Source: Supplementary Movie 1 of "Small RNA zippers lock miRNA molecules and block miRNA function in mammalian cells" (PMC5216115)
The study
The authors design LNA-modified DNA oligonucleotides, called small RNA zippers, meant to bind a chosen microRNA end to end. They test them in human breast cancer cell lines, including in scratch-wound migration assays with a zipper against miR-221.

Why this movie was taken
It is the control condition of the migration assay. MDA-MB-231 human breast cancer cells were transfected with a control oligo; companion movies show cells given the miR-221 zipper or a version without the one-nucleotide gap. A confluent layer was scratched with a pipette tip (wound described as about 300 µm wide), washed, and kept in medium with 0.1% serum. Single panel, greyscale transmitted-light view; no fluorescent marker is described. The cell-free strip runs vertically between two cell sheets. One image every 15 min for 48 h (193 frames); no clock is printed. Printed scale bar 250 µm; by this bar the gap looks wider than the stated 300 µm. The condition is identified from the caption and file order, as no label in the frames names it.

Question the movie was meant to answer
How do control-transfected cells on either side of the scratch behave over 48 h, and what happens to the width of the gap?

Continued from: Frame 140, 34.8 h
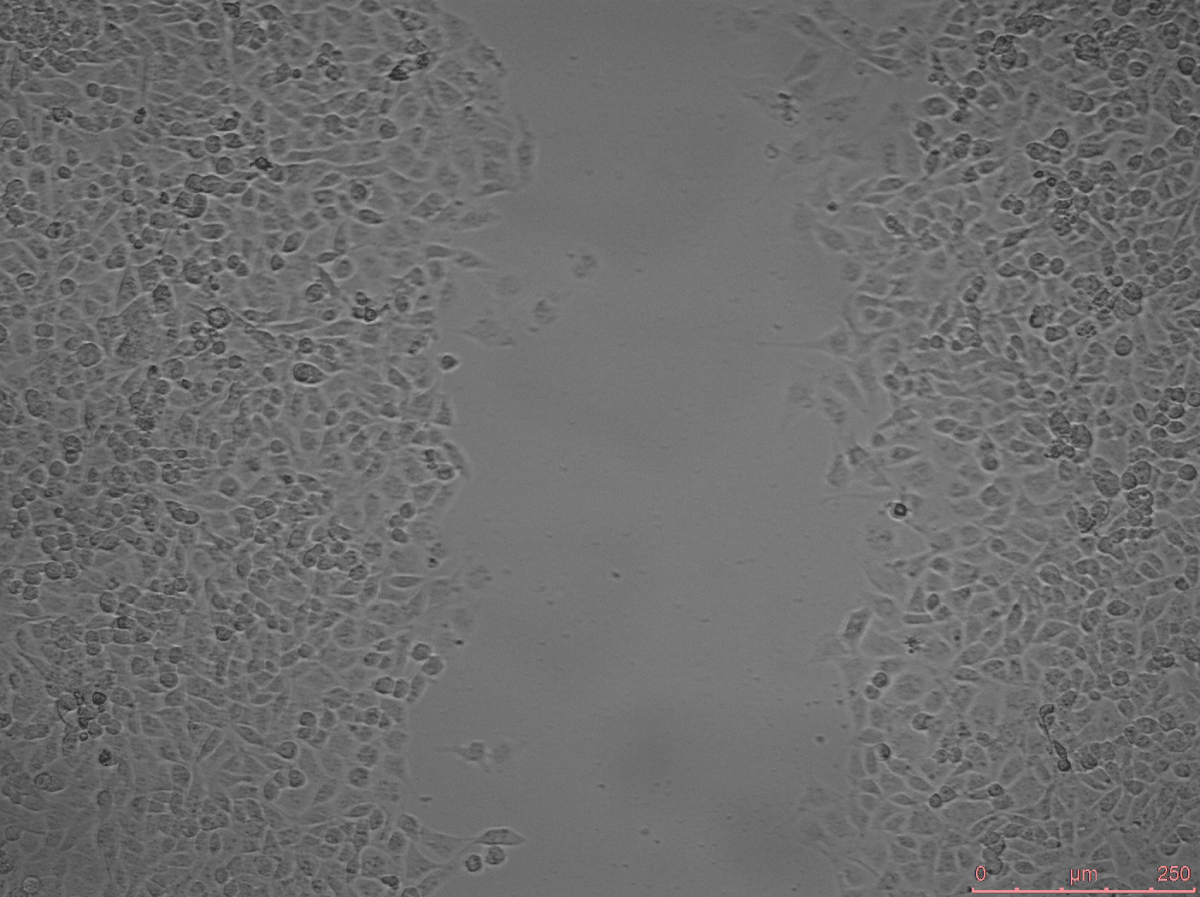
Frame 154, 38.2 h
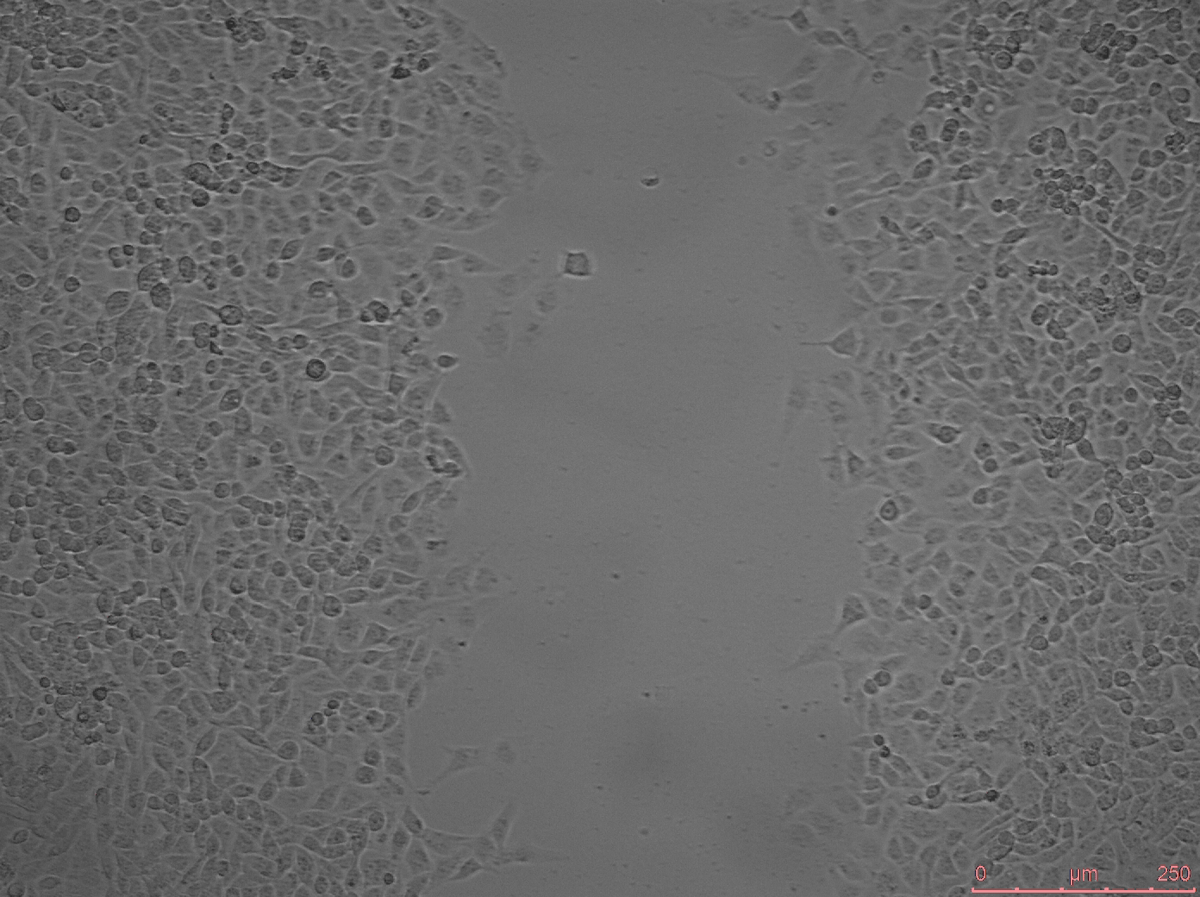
Division is now followed by re-adhesion at the border, but the rebuilt protrusions yield little traction: the gap narrows by less than about 10 µm in 3.5 h. The compact pairs along the lower denser edge flatten, and the daughters of its lowest leader taper into the gap by 36.5 h, fitting renewed integrin contacts and lamellipodia. A stray near the upper part of this edge rounds by 35.2 h, looks paired at 36.0 h and is flat by 37.5 h, probably another division; a second stray contracts to an angular body by 38.2 h, perhaps entering mitosis. The dark leader keeps a short point but stays compact and undivided more than 7 h after rounding, which suggests damage or arrest rather than normal mitosis.

Opposite, the long probing process shortens by roughly 40-50 µm while its cell body stays near the sheet. Its tip adhesions probably failed before actomyosin tension could pull the body forward. Farther down, a border cell extends a tapered protrusion into the gap by 37.8 h, so motility persists, but individual gains and retractions largely cancel.

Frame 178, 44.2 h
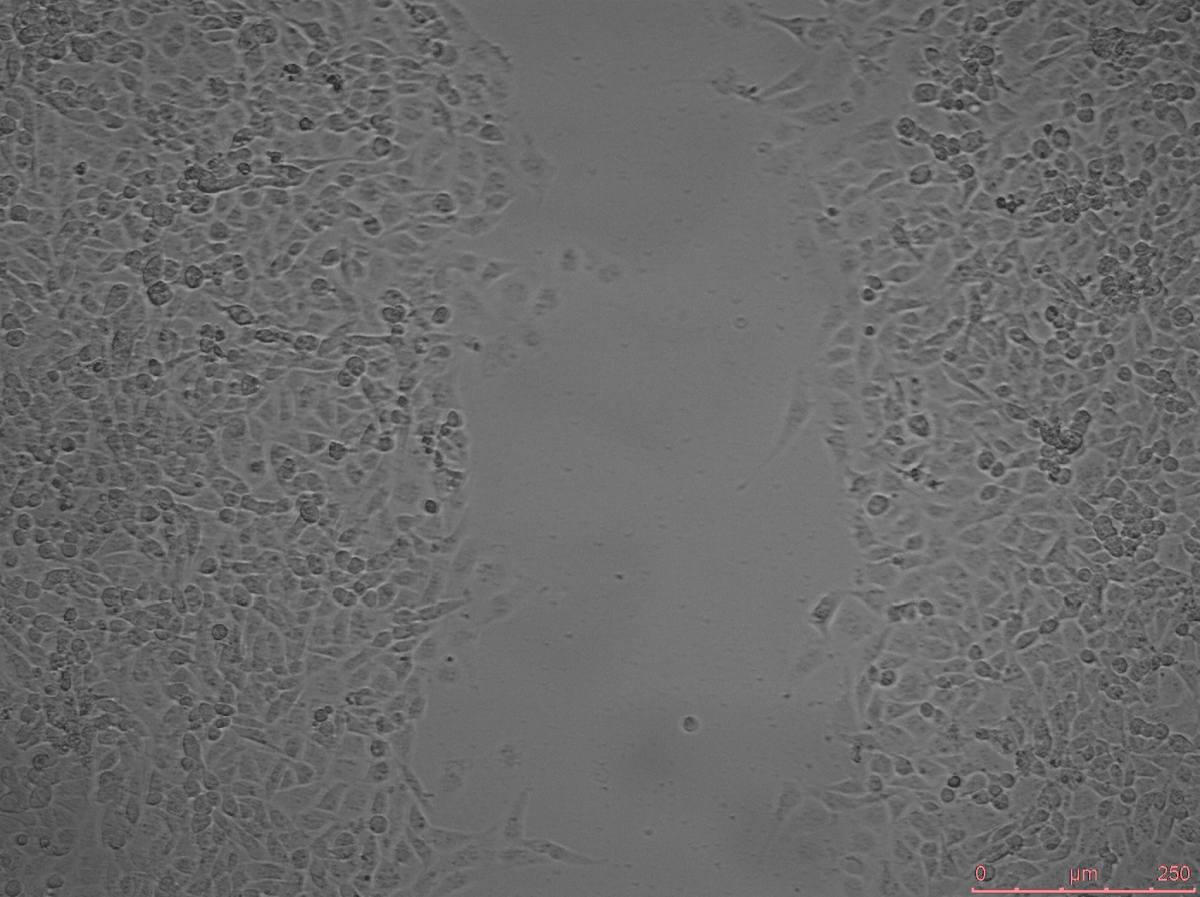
A few border cells finally turn protrusion into travel, but too few to move the front: the gap narrows by no more than about 10-20 µm in 6 h, unevenly. On the lower wider-spaced edge, the leader with a process into the gap keeps its place until about 41 h, then its body advances roughly 30 µm, probably because firmer integrin adhesions let myosin pull the rear forward. Higher on this border, an elongated cell sends a thin process tens of micrometres further into the gap, but its body stays put. On the opposite lower border, a leader also reaches further.

The angular stray is replaced by two cells by 39.2 h, supporting division; they flatten and stay local, again separating proliferation from directed migration.

The dark undivided leader on the denser edge shrinks to a small remnant by about 41 h, so it probably died after its long rounding. Granular clusters grow within both sheets, suggesting further cell loss.

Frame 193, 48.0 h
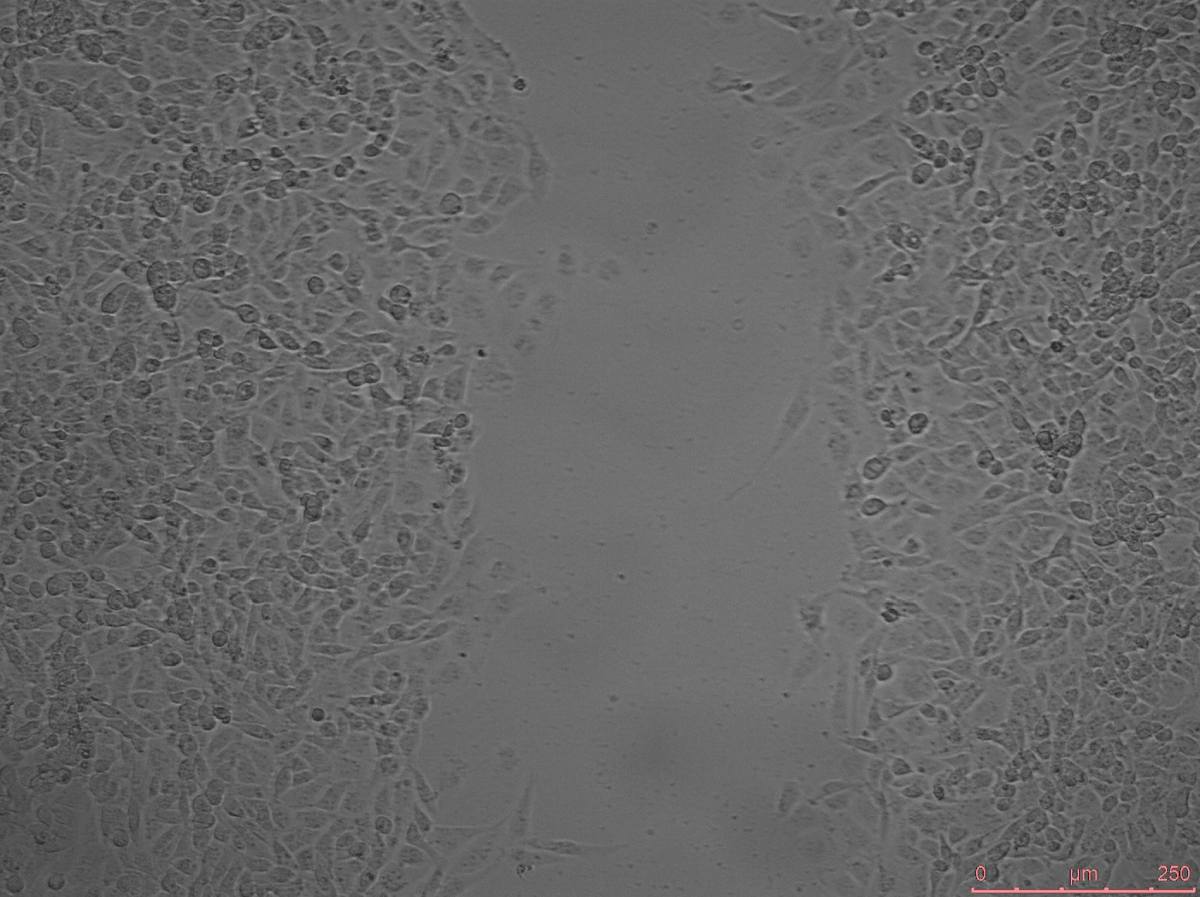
The border cells end the 48 h still probing rather than advancing: the gap does not measurably narrow in this last interval. It finishes averaging about 350-380 µm, from under 300 µm near the upper end to over 400 µm lower down, so about 35-40% has closed, with the fastest progress early on. The elongated cell on the wider-spaced edge lengthens its thin process by perhaps 15-20 µm while its body stays put, suggesting tip adhesions too weak for myosin to pull the rear forward. Lower on that edge, a leader turns ragged and shifts outward slightly, perhaps because it is dying.

Turnover continues there. One cell rounds by 47.5-48 h, possibly entering mitosis, while its round neighbour stays undivided for nearly 4 h. Lumpy bodies appear nearby, probably apoptotic. Two round bodies resting in the gap drift away from 46.8 h onward, having never spread.

The control baseline is thus slow and uneven. Because divisions continued throughout, closure here cannot be credited to migration alone.

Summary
Scratching gave MDA-MB-231 border cells free space on one side. Such cells normally crawl by actin-driven protrusion, integrin grip and myosin contraction; none of these molecules was imaged. Edge cells tapered outward within 6 h, and both sheets crept in as loose individuals rather than a coherent front. The gap narrowed from about 600 to about 450 µm by 19 h, at 7-8 µm/h, then at less than half that rate to about 350-380 µm at 48 h.

Division continued throughout despite 0.1% serum. Border cells rounded, cleaved and re-spread, for example at 16-18 h, 27-30.5 h and 34.2-34.8 h, interrupting crawling while adding cells. Some daughters re-spread along the mother's retained process, one of them straight into the gap at 28.5-29 h. Later protrusions often retracted or lengthened without the body following (34.8-38.2 h, 48 h), although one leader advanced about 30 µm after 41 h. Round and granular cells accumulated in both sheets, probably through crowding, division and death. Slow closure thus reflects weak net migration plus proliferation, minus cell loss; their shares cannot be separated here.

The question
Control cells on both sides advanced unevenly, roughly 110 µm per side in 48 h, closing 35-40% of the gap without bridging it. Two thirds or so of the narrowing came before 19 h, and the strip remained open at 48 h. Comparable MDA-MB-231 controls in 0.1% serum closed about 30% in two days, against about 60% with added miR-221 or miR-222 (PMC6271560). The movie therefore answers the descriptive question clearly, within the limits of ragged edges and one field. It only partly isolates migration, because division persisted and some cells apparently died. Blocking miR-221/222 also slowed entry into S phase in such cells (PMC6271560), so a zipper effect on closure could include fewer divisions. Measured the same way and from similar starting widths (570-610 µm), the zipper field closed about 30% and the version without the nucleotide gap about 35%. That order fits the design, but the differences are small and each condition is one field, so replicates are needed. All three gaps began about twice the stated 300 µm.

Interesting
First, strays divided and re-spread but hardly travelled, and by 48 h the denser sheet had nearly reached the upper ones. Neighbours may bias edge cells outward, or strays may be damaged. The behaviour is clear, the cause uncertain. Seeding single cells beside and away from a sheet, with nuclear tracking, would test this.

Second, a giant cell stayed round from about 3 h to 32 h, became two-lobed, then fragmented, while another apparently divided by 14.5 h. Death after mitotic arrest of a polyploid cell is likely, but unproven; attempted multipolar cleavage is possible. Labelled H2B with a caspase reporter would distinguish arrest, multipolar division and apoptosis.

Third, closure slowed after 19 h while long protrusions persisted. Low serum, weak adhesion, mitotic interruption or cell death could limit translocation. I am confident of the slowing, not the cause. Restoring serum, varying matrix coating, or blocking division while tracking paxillin-labelled adhesions and individual cells would separate these explanations.

